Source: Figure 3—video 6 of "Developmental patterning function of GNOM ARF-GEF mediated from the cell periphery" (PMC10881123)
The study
The authors work with Arabidopsis thaliana seedlings. They ask where in the cell GNOM, a regulator of membrane trafficking needed for developmental patterning, acts, and test whether endocytosis and secretion depend on it, using gn knockout mutants and fluorescent reporters.

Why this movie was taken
It is the wild-type control for a matching movie of a gn knockout seedling. The epidermis of the hypocotyl (seedling stem) of a dark-grown wild-type seedling is filmed; the controls were wild-type siblings from the populations segregating for the mutation. The cells express TPLATE-GFP, which marks the TPLATE complex, a component of the clathrin-coated pits that form at the plasma membrane during endocytosis. Single panel, one GFP channel in greyscale. TIRF microscopy shows only the plasma membrane and the cytosol just beneath it. According to the methods, time lapses were 100 frames at 1 s intervals, 200 ms exposure; the printed clock runs from 00:01 to 01:40 (min:s). Scale bar 10 µm.

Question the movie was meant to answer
How is TPLATE-GFP distributed at the cell surface in the wild type, and how does its signal behave over time?

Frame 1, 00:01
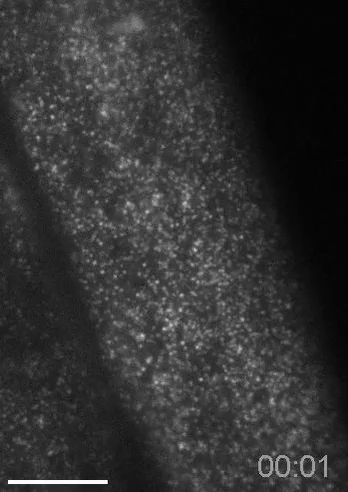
The outer plasma membrane of a hypocotyl epidermal cell is engaged in endocytosis at many sites at once: TPLATE-GFP forms hundreds of small, separate foci over the long cell crossing the field, and a neighbouring cell carries similar but dimmer ones. TPLATE belongs to an eight-subunit adaptor complex that, in other work on plants, gathers at the membrane with AP-2 and clathrin, helps bend the membrane into a pit, and leaves around the time the vesicle is released, typically within tens of seconds. Each focus is therefore probably one forming pit, or several too close to resolve, and the range of brightness would fit pits at different stages of assembly, though unequal distance from the coverslip also alters brightness in TIRF. The dark strip between the cells is where their membranes curve away at the shared side walls, out of the illuminated layer.

Within the cell the foci are dense but uneven, with sparser patches and local clusters. The haze between them probably includes cytosolic TPLATE available for recruitment.

GNOM activates ARF GTPases, and the study asks whether endocytosis needs it. This wild-type cell sets the reference for the knockout. One frame shows distribution only; turnover has to come from following foci over the next 100 seconds.

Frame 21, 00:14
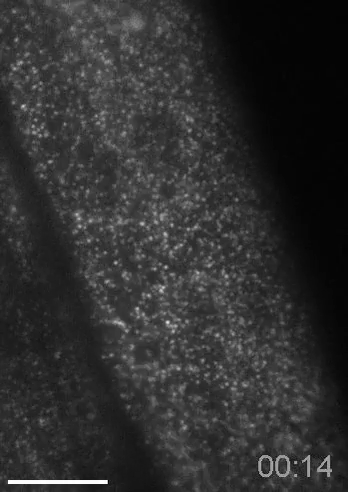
The cell is replacing its endocytic sites while keeping their overall number about the same, close to 0.8 foci per square micrometre. Few of the bright TPLATE-GFP foci seen 13 seconds ago can be matched now, yet the membrane is still densely covered and no large region has emptied. One focus in the upper part of the cell, already present at 00:01, holds its position, is brightest near 00:05, stays distinct to about 00:12 and is no longer prominent by 00:14. That is roughly 12 seconds at one fixed site, which fits a pit carrying and then losing its TPLATE, although its first recruitment was not recorded. The field is too crowded to time most foci, and a focus can also fade by moving deeper, out of the TIRF layer.

The haze between foci shifts too, and by 00:14 dark, rounded patches a few micrometres wide lie near the side wall. These are probably organelles passing beneath the membrane and displacing cytosolic TPLATE. A short bright streak beside them, new in this frame, could be aligned pits or cytosol squeezed against the membrane.

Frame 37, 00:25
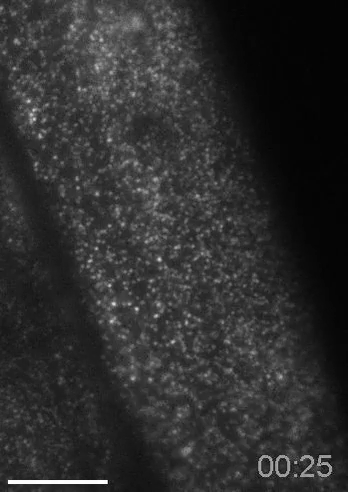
The cell keeps up steady endocytosis: individual TPLATE-GFP foci come and go while the membrane stays densely covered, with no wave or directional spread. Near the side wall, one focus appears to hold its place from about 00:19 to 00:23 and is dimmer by 00:25, while a few neighbours brighten by 00:23 and are still in place at 00:25. Stationary foci that gain and lose signal over seconds fit pits assembling and maturing at fixed sites, rather than vesicles travelling beneath the membrane.

The cytosol underneath moves faster. The streak and dark rounded patches near the side wall are gone by 00:16, so a row of aligned pits now seems unlikely; passing organelles and displaced cytosol explain them better. A darker area in the upper cell persists, however, perhaps over a slower organelle or where the membrane lies slightly farther from the coverslip. Dense foci along the upper side wall also persist as a group, although their members change.

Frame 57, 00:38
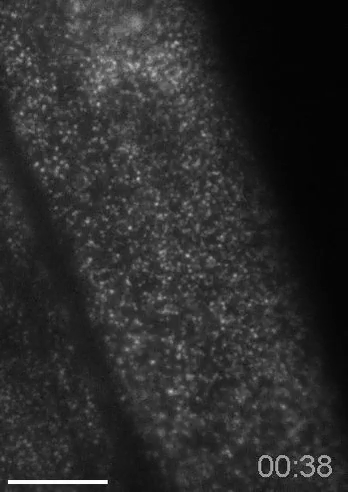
The cell continues steady endocytosis: individual TPLATE-GFP foci are replaced, but the membrane stays densely covered. The bright group along the upper side wall, still distinct at 00:33, has thinned and dimmed by 00:38, so this was probably a temporary cluster of pits rather than a fixed hotspot.

The cytosol rearranges more slowly in the upper cell. From about 00:33, a hazy zone strengthens into a band across it, and the neighbouring dark area loses its compact outline. The haze and the foci within it brighten together, which fits thicker cytoplasm bringing more TPLATE near the membrane, or the membrane lying closer to the coverslip, as well as increased recruitment.

Two unusually bright foci near the side wall at 00:29 flare and fade without moving: one brightens from 00:27, peaks at 00:29 and is weak again by 00:32, while the other is bright for only about two seconds. A bright close pair a few micrometres farther along the cell at 00:31 is separate, since one of its members has kept its place since at least 00:25. Fixed positions argue for short-lived pits rather than bodies carried by streaming. In other work, part of the clathrin at the plant membrane is likewise too brief to be a productive pit (PMC13176895), but nothing here shows whether these released vesicles.

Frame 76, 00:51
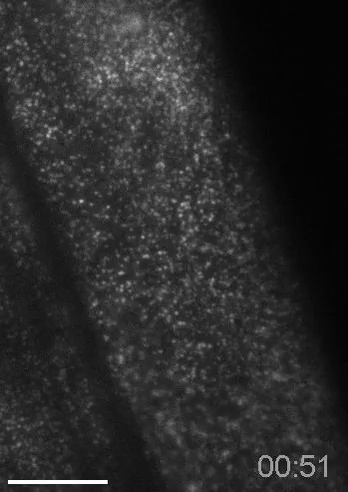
The cell keeps turning over its endocytic sites at roughly constant density, and one site near the side wall can be followed. Of two adjacent bright TPLATE-GFP foci there at 00:40 to 00:42, one is no longer distinct by 00:45. The other holds its place until about 00:47, weakens by 00:49 and is inconspicuous by 00:51. Neighbours losing signal at different times fit separate pits finishing independently, though the disappearance alone does not prove vesicle release. A small cluster nearby becomes distinct around 00:47 and persists.

The bright zone in the upper cell persists but reshapes, extending along the outer flank by 00:51. Foci and haze still change together there, so shifting cytoplasm or membrane height remains as plausible as locally increased recruitment. A short streak at its inner end at 00:40 breaks up by 00:45, probably a passing cytoplasmic strand or body. The lower cell's foci look dimmer and softer, perhaps because that membrane lies farther from the coverslip, so this is not evidence of less endocytosis.

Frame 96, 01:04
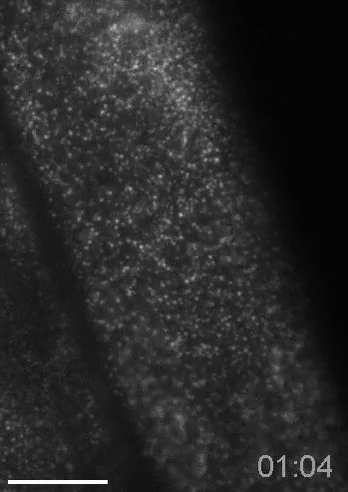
The cell continues to replace its endocytic sites without depleting the membrane: a bright TPLATE-GFP group near the side wall at 00:51 is no longer distinct by 00:53, while foci remain dense elsewhere. A compact cluster below the hazy zone in the upper cell stands out by 00:57 and holds its place through 00:59. By 01:02 it has weakened, but a dimmer focus is still there at 01:04. Its fixed position over seven seconds or more suits a few neighbouring pits that lose TPLATE at different times, and makes a body merely pausing beneath the membrane less likely.

The upper bright zone retreats from the cell's middle and is concentrated toward the outer flank by 01:04, with a short streak at its lower end. Haze and foci still shift together, so moving cytoplasm or changing membrane height probably contributes. Near the side wall in the lower cell, soft patches brighten from about 00:59 and have reshaped by 01:04. They are broader than pits and are more likely cytoplasm or organelles near the membrane than new endocytic sites.

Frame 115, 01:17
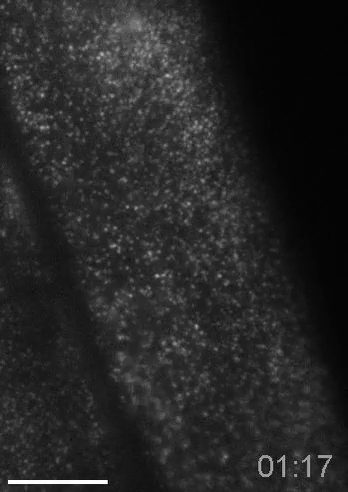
The cell sustains endocytosis by replacing pits at fixed sites. One TPLATE-GFP focus in mid-cell, already visible at 01:04, is brightest at 01:06, weaker at 01:08 and no longer distinct by 01:10, without clearly moving. That sequence fits a pit reaching peak TPLATE and then losing it, though vesicle release itself cannot be seen and the focus could also have sunk slightly.

The bright upper zone briefly gains a sharper inner edge at 01:06, then loosens, while a group of foci on the outer flank is distinct by 01:13 and broader at 01:17. An edge that forms and blurs within seconds suits moving cytoplasm or an organelle boundary better than coordinated pit assembly, but the flank foci may include genuine new pits.

In the lower cell, the soft patches seen at 01:04 fade, and others lie farther up the side wall by 01:13 to 01:17. Their size and rapid rearrangement support the earlier reading of cytoplasm or organelles beneath the membrane.

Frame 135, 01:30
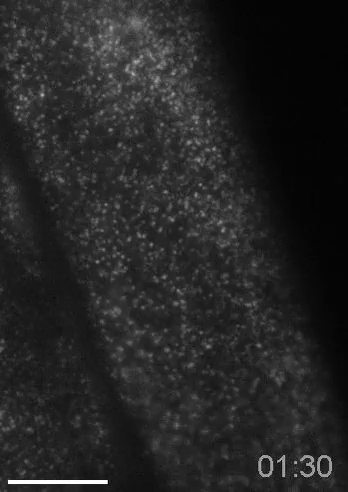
The cell is still running steady, unsynchronised endocytosis. Of a close pair of TPLATE-GFP foci in mid-cell at 01:17, one remains in place but weaker at 01:19, and neither stands out by 01:21. On the outer flank of the lower cell, another focus is distinct at 01:23 and 01:25 in the same position, then inconspicuous by 01:28. Loss without visible travel again fits pits shedding TPLATE at fixed sites, although sinking out of the TIRF layer could look the same.

The upper bright zone persists, smoother around 01:21 to 01:23 and more finely punctate by 01:28 to 01:30. A hazy spot at its top, broader than a pit, stays put throughout, perhaps a stationary organelle or membrane close to the coverslip. Dark gaps widen below the zone and in the lower cell by 01:30, while the soft patches by the side wall weaken. These are probably organelles and cytoplasm rearranging beneath a membrane that remains covered with pits, rather than a local halt in endocytosis.

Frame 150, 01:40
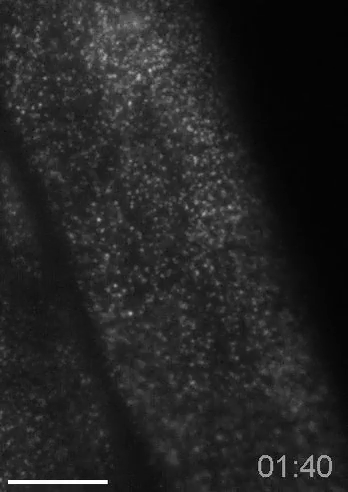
The cell ends the recording with endocytosis still spread over its outer membrane and sites replaced individually. TPLATE-GFP foci remain dense at 01:40, with no synchrony or travelling wave across the 100 seconds. The signal itself has weakened: by about a quarter in the neighbouring cell, which suggests bleaching, and by about two fifths at the lower end of this cell. There the foci have also become softer, so that membrane has probably drawn away from the coverslip as well. Loss of pits from the lower end cannot be excluded, but is not needed to explain the fading.

Near the side wall, an unusually bright focus at 01:33 is already present at 01:32 and still present at 01:34, weaker and in the same place. It therefore gains and loses signal on the spot, as a brief pit would, rather than being carried past. Two others are prominent only at 01:40 and cannot be followed further.

On the outer flank, a dense patch becomes distinct by 01:37 and persists to 01:40, while dark gaps open in the upper cell beside the bright zone. Haze and foci again change together, which favours shifting cytoplasm or membrane height over local recruitment alone. The hazy spot at the top stays put.

This provides the wild-type reference: many dispersed, short-lived sites.

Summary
A hypocotyl epidermal cell takes up plasma membrane by assembling many small clathrin-coated pits, which TPLATE-GFP marks while the complex is at the membrane. From 00:01 to 01:40 the outer membrane carries dense, dispersed foci, about 0.8 per square micrometre over most of the cell, and a neighbouring cell carries dimmer ones. The sites are replaced individually and in place: an upper-cell focus lasts from 00:01 to about 00:12, a mid-cell focus visible at 01:04 peaks at 01:06 and is indistinct by 01:10, and one near the side wall holds its place from 00:40 to about 00:47 before fading. Such stationary gain and loss fits pits recruiting and then shedding TPLATE, although vesicle release is not visible. Some groups outlast many single foci, such as the one along the upper side wall, distinct until 00:33. Beneath the membrane, cytoplasm and organelles probably cause the shifting haze and dark gaps, including the upper bright zone that strengthens from 00:33 and reshapes until the end. Signal falls through the recording, by about a quarter in the neighbouring cell and two fifths at this cell's lower end, where foci also soften. Bleaching plus a lower membrane drawing away from the coverslip would explain this without less endocytosis. No wave or synchrony appears, and the membrane stays covered with foci.

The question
In the wild type, TPLATE-GFP forms abundant, small, separate foci over the outer membrane, at uneven density and above a diffuse background that is probably partly cytosolic. The frames at 00:01, 00:25, 00:51, 01:17 and 01:40 show this distribution clearly. Foci appear and fade over seconds to tens of seconds, mostly without visible travel, as at 00:01–00:14, 00:40–00:51 and 01:04–01:10. The pattern of foci loses about half its one-second similarity within 8 to 10 seconds and keeps little of it after 20 to 30. The movie therefore answers the distribution clearly and the dynamics partly: turnover is plain at one-second intervals, but crowding, fading and changes in depth prevent reliable lifetimes for most foci. For comparison, other work gives productive clathrin events in hypocotyls a mean lifetime of 35 s (PMC13176895). The matching knockout movie also shows dense foci that come and go, but its cell is brighter, and one cell of each kind cannot settle whether GNOM is needed; that requires several seedlings and tracking.

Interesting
1. Foci group along the upper side wall until 00:33, and a patch on the outer flank strengthens gradually over roughly the last 20 seconds. Cells may form temporary endocytic hotspots, but membrane height and cytoplasm could produce the same pattern. Confidence is low. Imaging TPLATE with a uniform membrane marker, and testing clustering against randomised positions, would separate these.

2. The upper bright zone changes shape over tens of seconds, with haze and foci brightening together, while the lower end of the cell dims and softens and a broader hazy spot at the top stays put. I am fairly confident of the contrast, but not of its cause: moving cytoplasm over a fixed organelle, or a slow change in how the cell lies against the coverslip. Organelle and cytosol markers, plus actin disruption to stop streaming, would help.

3. Unusually bright foci near the side wall, at 00:29 and 01:33, flare for only a few seconds but keep their positions. They may be brief, perhaps unproductive, pits or pits that overlap; bodies carried by streaming are less likely because no travel is seen. Confidence is moderate that they are stationary and low on what they are. Faster two-colour imaging with clathrin would test whether they carry coat and release vesicles.

